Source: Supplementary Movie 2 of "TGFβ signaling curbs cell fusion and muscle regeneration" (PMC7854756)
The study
The authors grow primary myoblasts (muscle precursor cells) from the hindlimb muscles of adult wild-type C57Bl6/N mice, switch them to low-serum medium so that they differentiate, raise or lower TGFβ signalling, and test what this does to the making of multinucleated muscle cells.

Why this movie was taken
It is the treated half of a pair covering early differentiation; the other half, Supplementary Movie 1, shows untreated cells. Myoblasts were seeded at 10,000 cells/cm2 and induced to differentiate with recombinant TGFβ1 protein. Recording began 12 h later and lasted 12 h. The movie is a single brightfield panel with no fluorescent marker, so only cell outlines and shapes are seen. The methods give ×10 magnification and one image every 15 min. No clock is printed in the frames checked, and the file may contain repeated frames. Scale bar (white line, lower right) 400 µm.

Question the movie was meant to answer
How do myoblasts given TGFβ1 behave during early differentiation, in their movement and in their encounters with one another?

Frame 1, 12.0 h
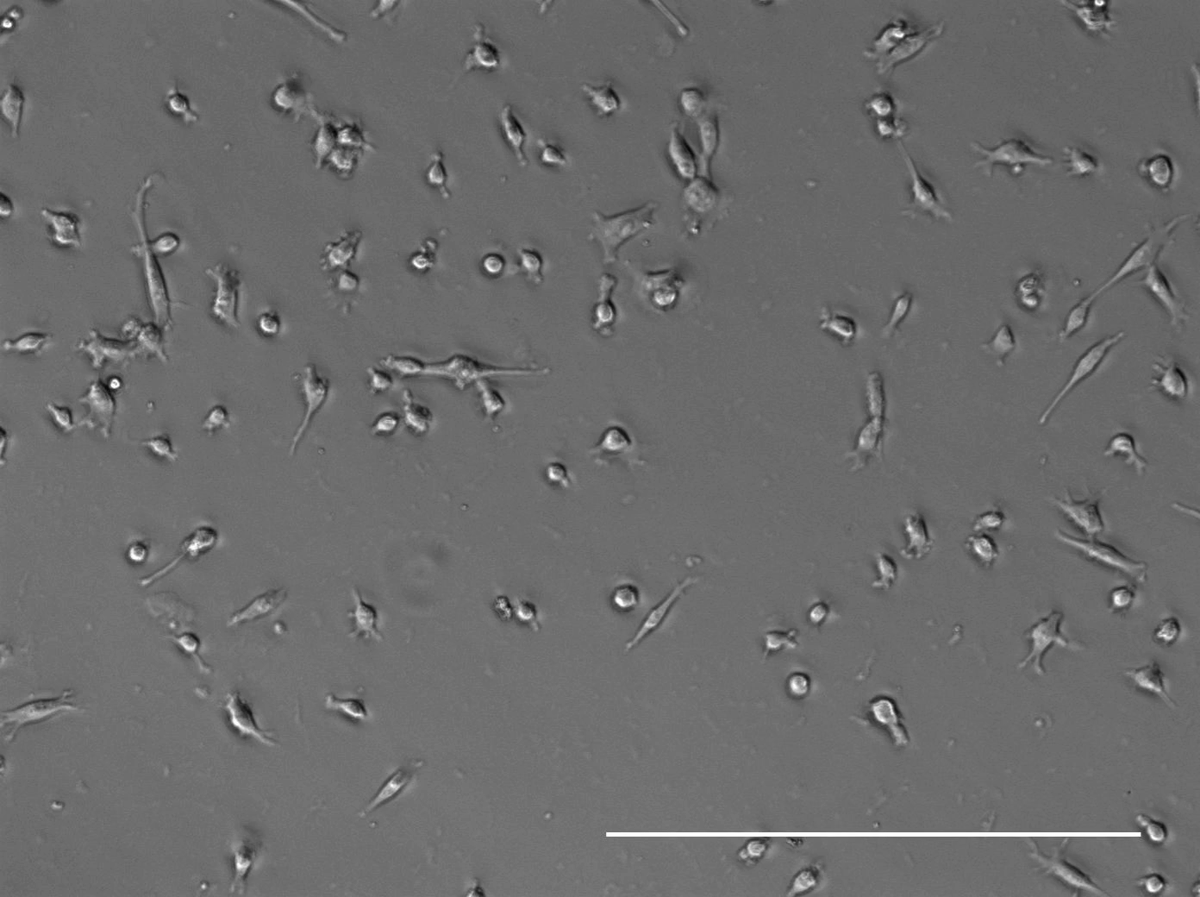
These are adult muscle precursors at the start of differentiation. In general, when serum and its growth factors are withdrawn, myoblasts leave the cell cycle, and MyoD and myogenin switch on muscle genes. The cells elongate, migrate, adhere and align, then actin remodelling and the membrane proteins Myomaker and Myomerger join them into multinucleated myotubes. TGFβ1 acts on this through its type I and II receptors, which phosphorylate SMAD2/3. In other work that signal restrains myogenic transcription and also alters actin and adhesion. TGFβ could therefore act at several steps: commitment, motility, contact or membrane merger. This movie can address movement and contact, but without a membrane or nuclear marker it cannot prove fusion.

After 12 h in TGFβ1, the population is still mostly separate, small cells, with no obvious myotubes. Their shapes are mixed: some have polarised into spindles, a few about 100 µm long, others bear short, irregular protrusions, and some are rounded, which could mean weak adhesion, division or dying. Most have open substrate around them, so meeting a partner will require migration. A few already touch in pairs or small clusters, including elongated cells lined up end to end, but contact alone does not show fusion. Whether TGFβ1 caused these shapes requires the untreated movie.

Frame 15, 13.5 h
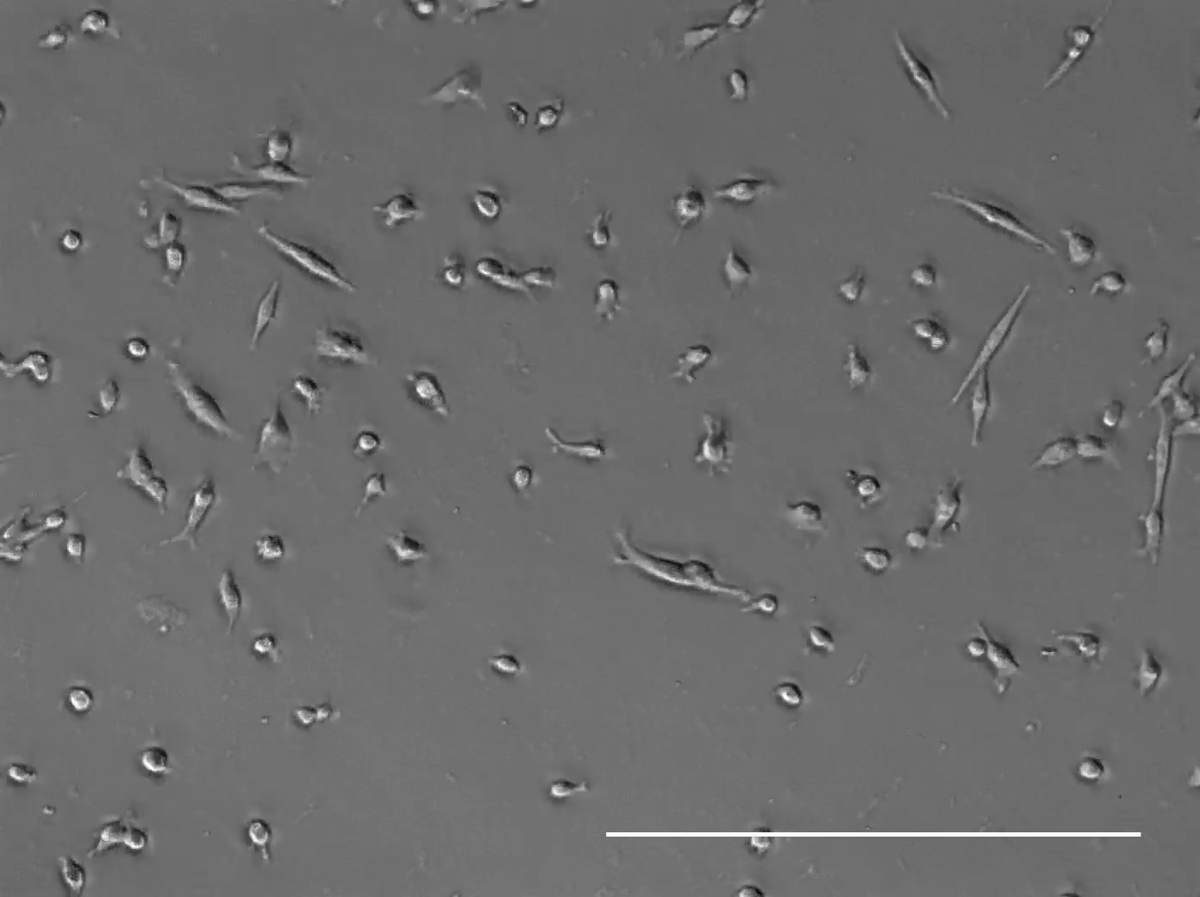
The myoblasts are highly motile after 12 h in TGFβ1, and they meet often but rarely stay together. Many move or change shape so much between successive images, roughly 11 min apart, that they cannot be followed with certainty, which points to fast turnover of actin protrusions and adhesions. Motility is uneven, though: one slim spindle barely moves from 12.8 h while its neighbours rearrange, and another near the right edge also keeps its place.

An elongated cell and several compact neighbours crowd together by 12.5 h, then the group largely breaks up by 13.0 h. Elsewhere, a branched group links several cell bodies through long processes at 13.0 h. It does not hold: by 13.4 h a compact pair and a separate two-bodied form lie there instead. At 13.5 h a long body of about 110 µm with a bulge appears in the same area, and a small cell touches its tip. It takes shape within one image interval, so overlapping cells are likelier than early fusion, although brightfield cannot tell them apart.

Migration is therefore not abolished, and encounters are not lacking. If TGFβ1 limits fusion, it probably acts later, on stable adhesion or membrane merger, though reduced commitment remains possible.

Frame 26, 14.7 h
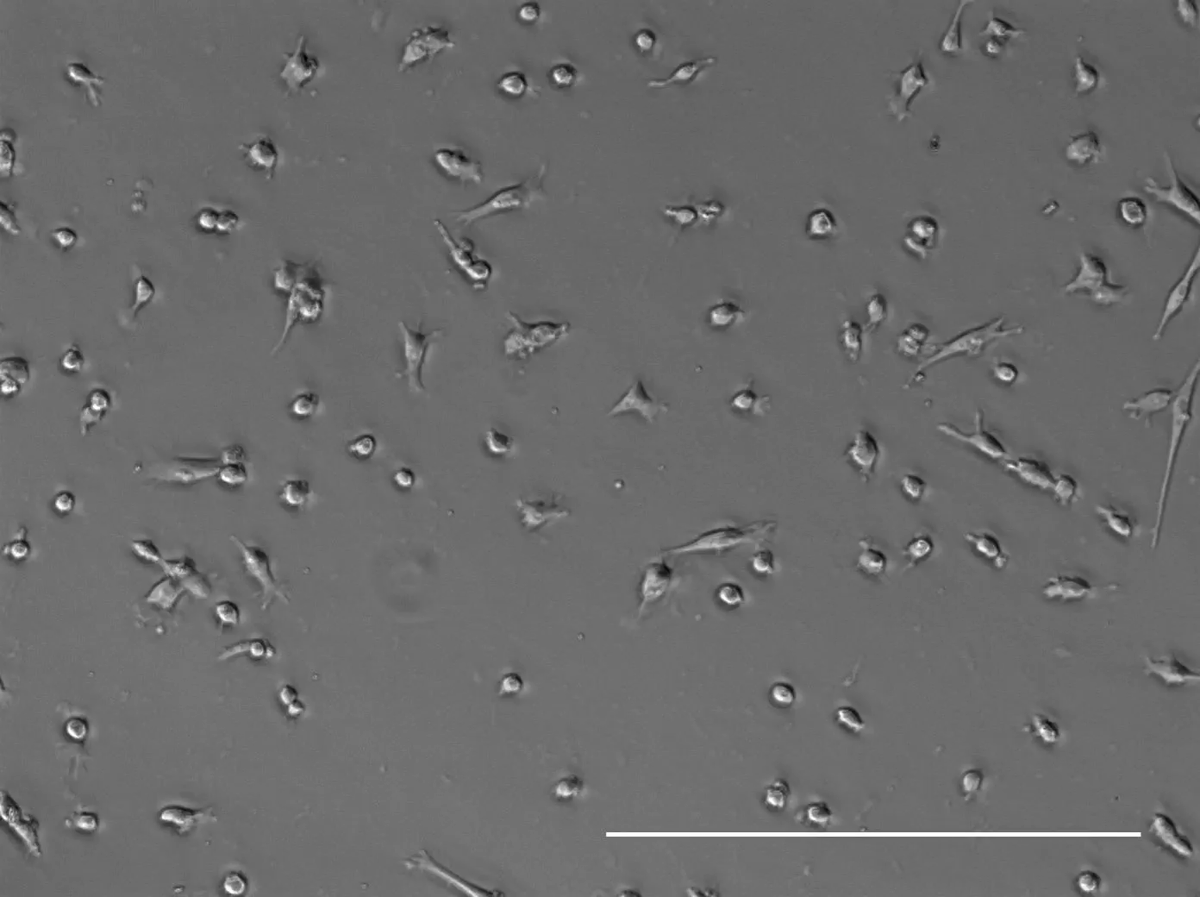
TGFβ1-treated myoblasts keep forming elongated contacts, but most come apart within about half an hour, which looks more like transient adhesion than merger. A spindle touched by a compact cell at 14.0 h becomes, or overlaps, a body of about 135 µm by 14.2 h. At 14.3 h only a compact cluster lies there. A similar long assembly at the centre lasts from 14.0 to 14.3 h, then gives way to a short, branched cell. The candidate fusion at 13.5 h also lost its long form by 13.7 h, so overlap now seems likelier. One long spindle at the field's edge does persist, so stable elongation is possible.

One cell probably divides: it rounds up by 13.7 h, stays put, and becomes a lasting doublet at 14.3 h, although a second cell could have attached. If so, at least some cells have not left the cycle, keeping reduced or delayed commitment in play alongside weak adhesion. A few small rounded cells hardly move; these may be poorly attached or failing, but most compact cells also travel.

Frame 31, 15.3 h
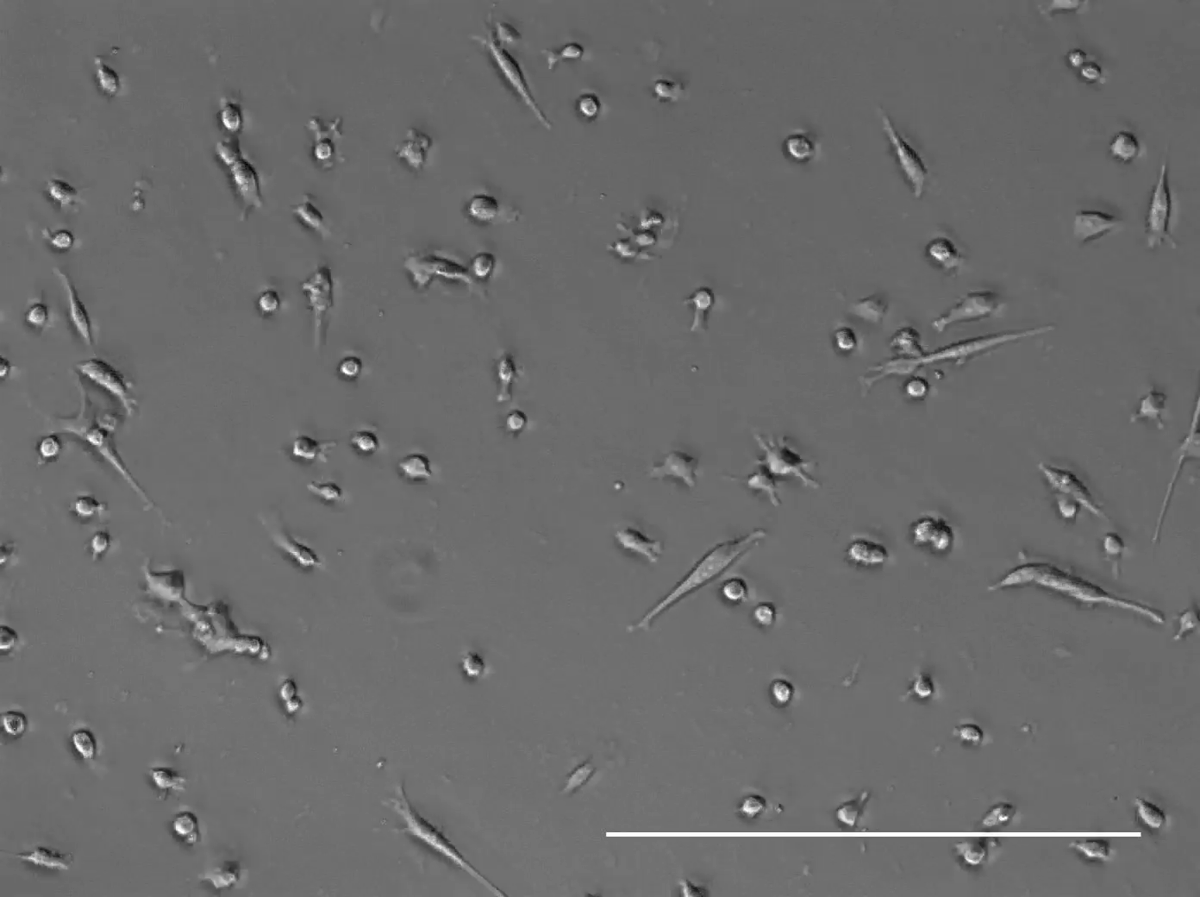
Among these TGFβ1-treated myoblasts, a minority now hold their polarity and lengthen in place, while many contacts still come apart. The spindle beside a compact cluster grows steadily from about 95 to 150 µm, probably by extending its cytoskeleton at both ends. Neighbours touching it remain distinct at 15.3 h, so this growth does not require fusion.

Two encounters are better candidates for merger. Near the field's right edge, a compact cell sits at the tip of an elongated one from 14.8 to 15.1 h, and by 15.3 h a single smooth body of about 135 µm, broad at that end, has replaced them. At the centre, two converging spindles become one, but a rounded cell appears where the second ended, so it may simply have retracted.

By contrast, a cluster in the left half that stretched into a linked pair has lost its upper partner by 15.3 h. Stable polarity and adhesion are therefore possible under TGFβ1, but uncommon.

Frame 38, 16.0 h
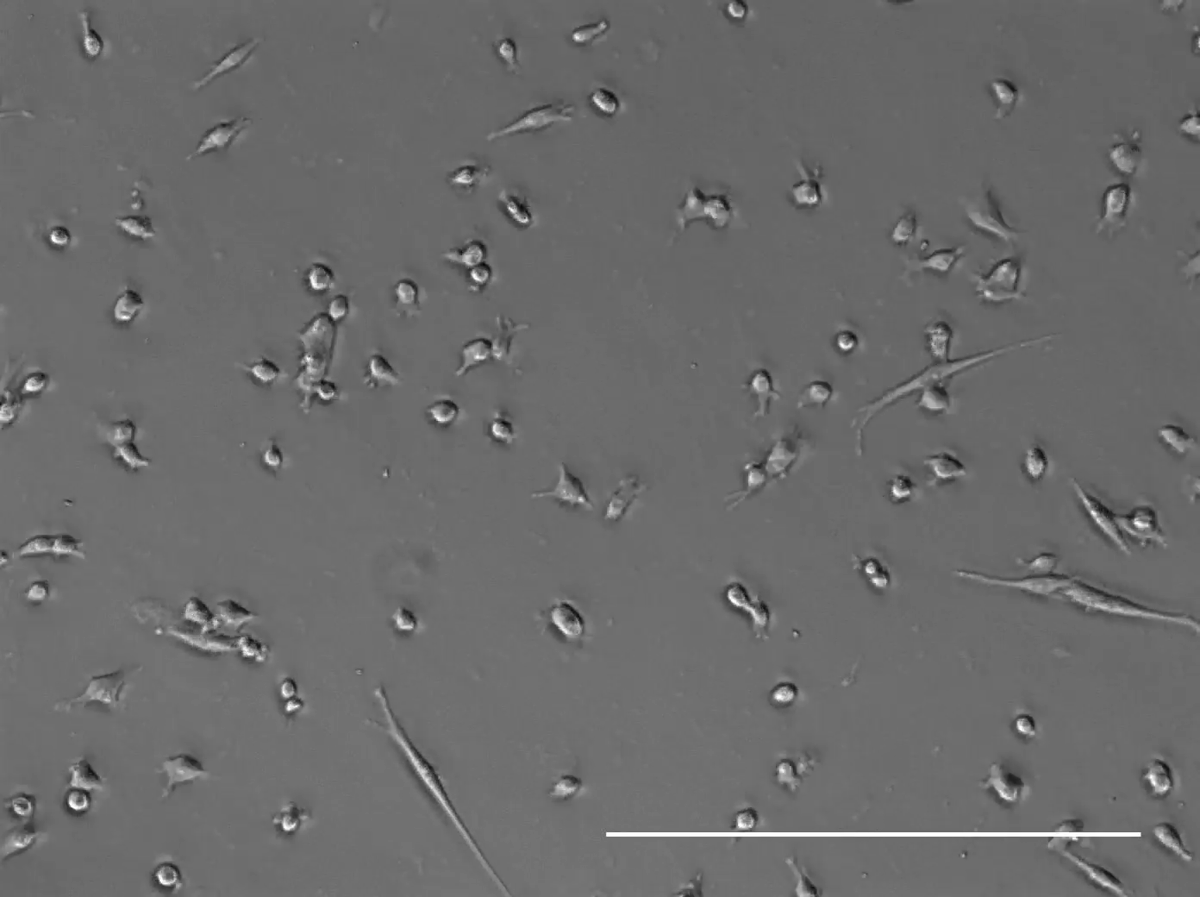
TGFβ1-treated myoblasts are splitting further into two behaviours: a few hold a stable polarised form and lengthen, while most keep moving and swapping partners. The spindle flanked by compact cells reaches about 170 µm, and its neighbours still look distinct. A long cell at the lower field edge steadily advances its tip while its cell body follows by about 50 µm, so it is crawling as well as extending.

The merger candidate near the right edge keeps a long form in every image and now spans at least 185 µm, but it does not look fused. By 15.4 h a second body with its own outline lies along the long one, and an oblique boundary still crosses the middle at 16.0 h. The cells are probably adhering and sliding along each other, which lengthens the pair without joining membranes. The central candidate is gone by 15.7 h with only compact cells in its place, so lasting fusion there is unlikely.

Elsewhere, on the left, cells string into chains by 15.7–15.8 h that rearrange into pairs or a compact cluster by 16.0 h. Contacts therefore still form readily, but seldom become stable alignment, perhaps because adhesions mature poorly or few cells are fusion-competent.

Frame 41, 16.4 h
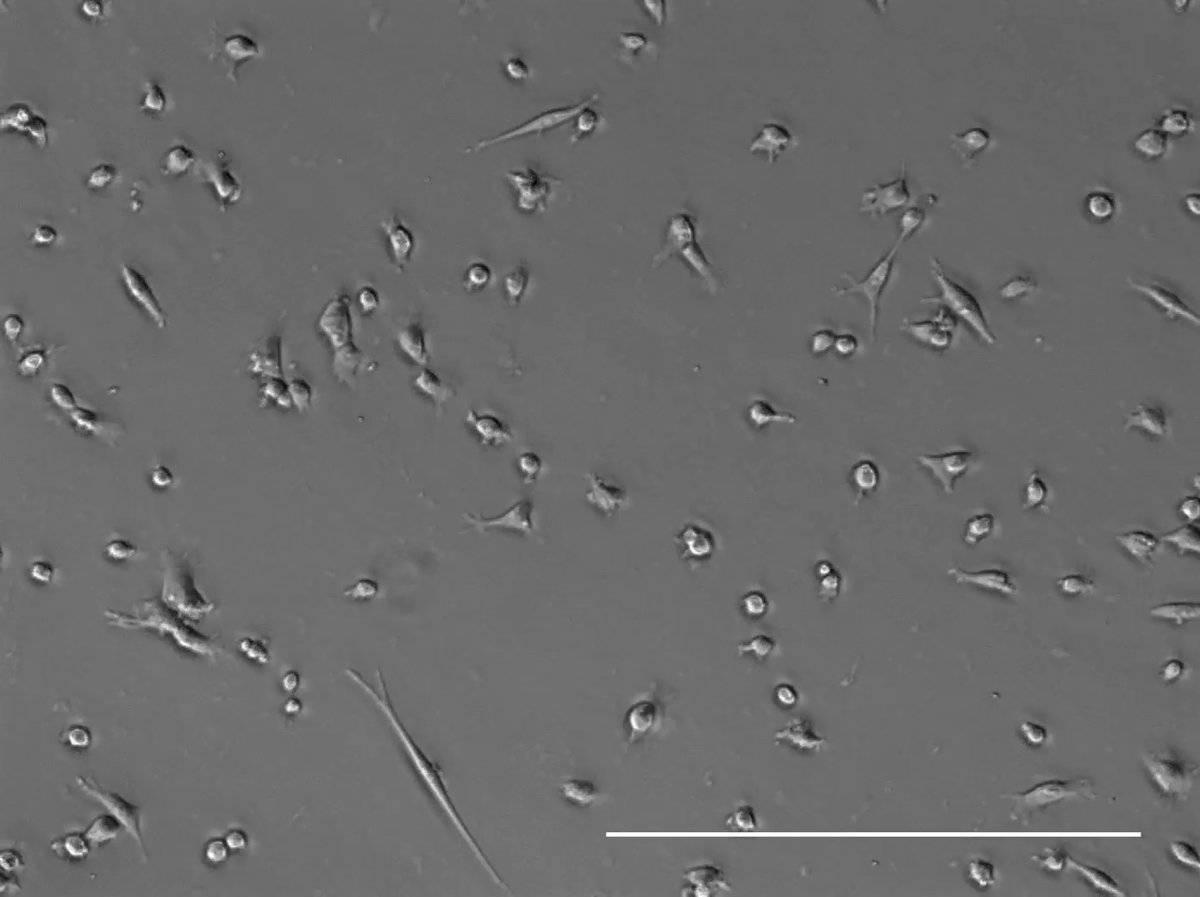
TGFβ1-treated myoblasts can lose long-lasting elongation as abruptly as brief contacts. The 170 µm spindle, which had lengthened for over an hour, is gone by 16.1 h, leaving only a compact cluster; it probably released its adhesions and contracted, or moved off. By 16.4 h a shorter spindle lies just above a cluster there, perhaps the same cell re-extending.

The overlapping pair near the right edge also comes apart. By 16.1 h its place is taken by a short spindle touching a compact cell, with a separate spindle beyond, so its members had been adhering rather than fused.

Near the centre, an oval cell apparently stretches to about 100 µm at 16.1 h, then rounds again by 16.4 h. Two cells stay elongated. The long cell at the lower edge remains forked at its upper end, which advances roughly 25 µm. Near the upper edge, a spindle lengthens from about 75 to 110 µm while a rounded cell settles against it and stays distinct, so this growth does not need fusion.

Polarity and adhesion thus seem reversible in most cells. Untreated cells over the same early hours also lose elongated forms between images, so this reversibility is not specific to TGFβ1.

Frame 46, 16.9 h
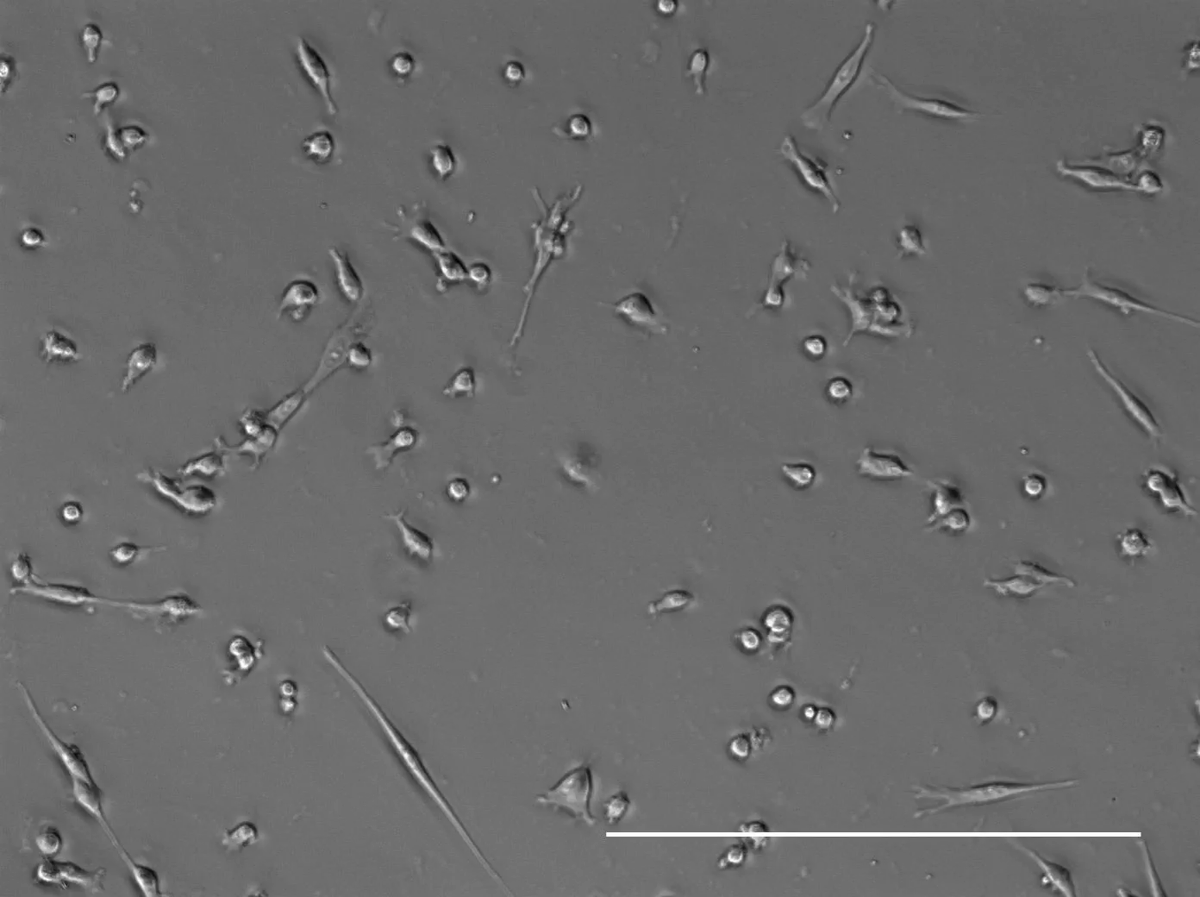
The TGFβ1-treated myoblasts are now joining into longer chains, so they can align end to end, at least briefly. On the left, separate clusters and broad, spread cells link up by 16.7 h, and by 16.9 h they form an oblique string about 150 µm long with compact cells beyond its lower end. Its cell bodies stay separate, with narrow waists between them, which suggests adhesion and traction rather than merger. Below it, two crossed cells swing into line and are drawn apart along a thin bridge; in the corner, several bodies form another chain.

Two cells also hold a polarised form without an obvious partner. The long lower-edge cell loses its fork, and its upper tip advances about 25 µm while its cell body shifts nearly 20 µm the same way. Its lower end lies outside the field, so crawling and extension cannot be separated. A spindle near the lower right grows from about 70 to 120 µm and holds.

Reversal continues elsewhere: a cell right of the long one stretches at 16.6 h but is compact by 16.7 h, and the spindle near the upper edge is replaced by two rounded cells. Whether these chains outlast earlier ones is the next test.

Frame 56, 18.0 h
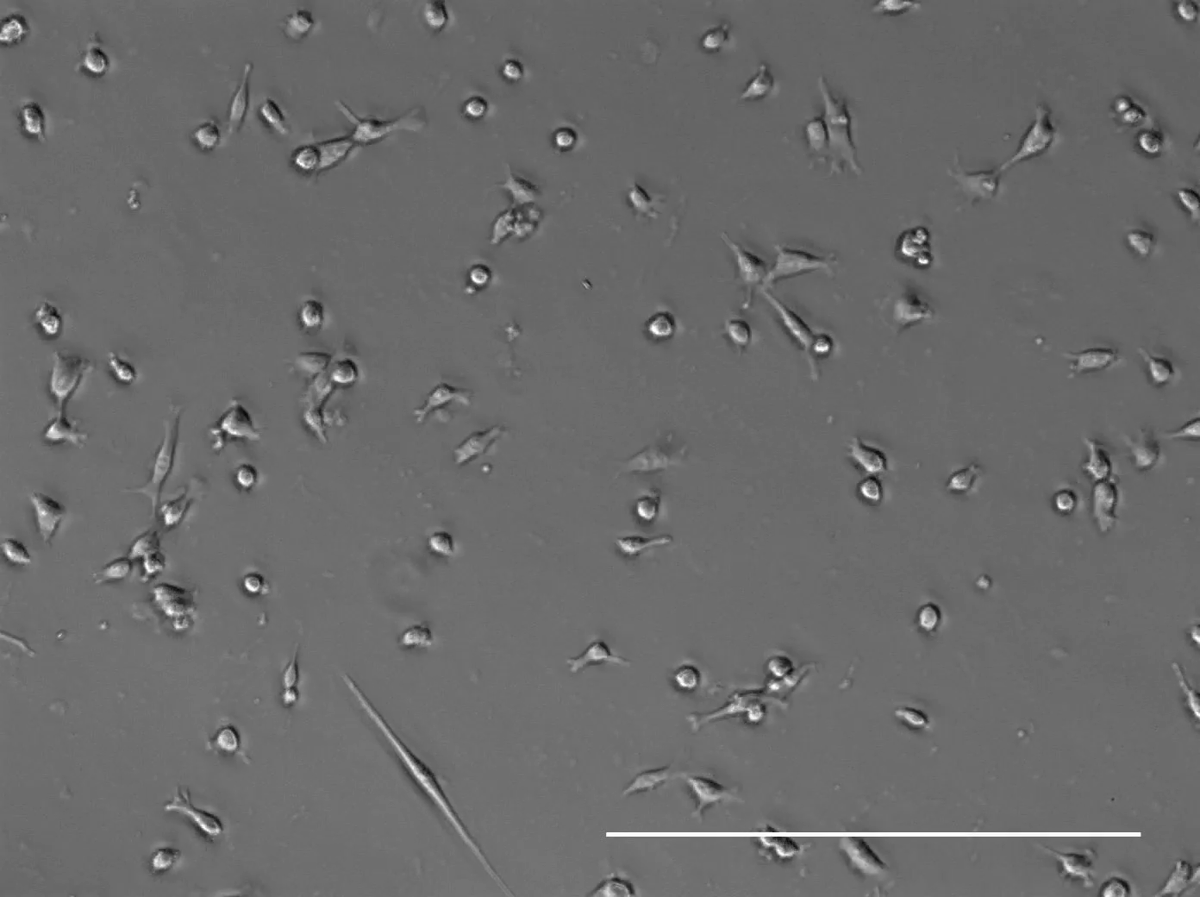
The chains seen at 16.9 h do not mature: these TGFβ1-treated myoblasts can adhere and line up, but they do not hold the alignment. By 17.1 h the oblique left-hand string has separated into compact clusters and a spindle of about 105 µm, which at 17.3 h resolves into two joined bodies. A spindle there meets a flattened cell and another cluster by 17.5 h, and by 17.7 h a chain of about 200 µm occupies the area. Narrow waists still mark separate bodies, and by 18.0 h only a small, irregular group remains. Both lower-left chains and the lengthening lower-right spindle are also lost early in the interval.

Contact formation and motility therefore persist, while stabilisation fails, probably because traction and rapid protrusion turnover outpace adhesion strengthening. Fusion competence remains untested.

The long lower-edge cell keeps its polarity, but after 17.7 h its upper tip withdraws roughly 25 µm and its body slips back about 15 µm, so even its extension is reversible. New short groupings elsewhere at 18.0 h show that encounters continue.

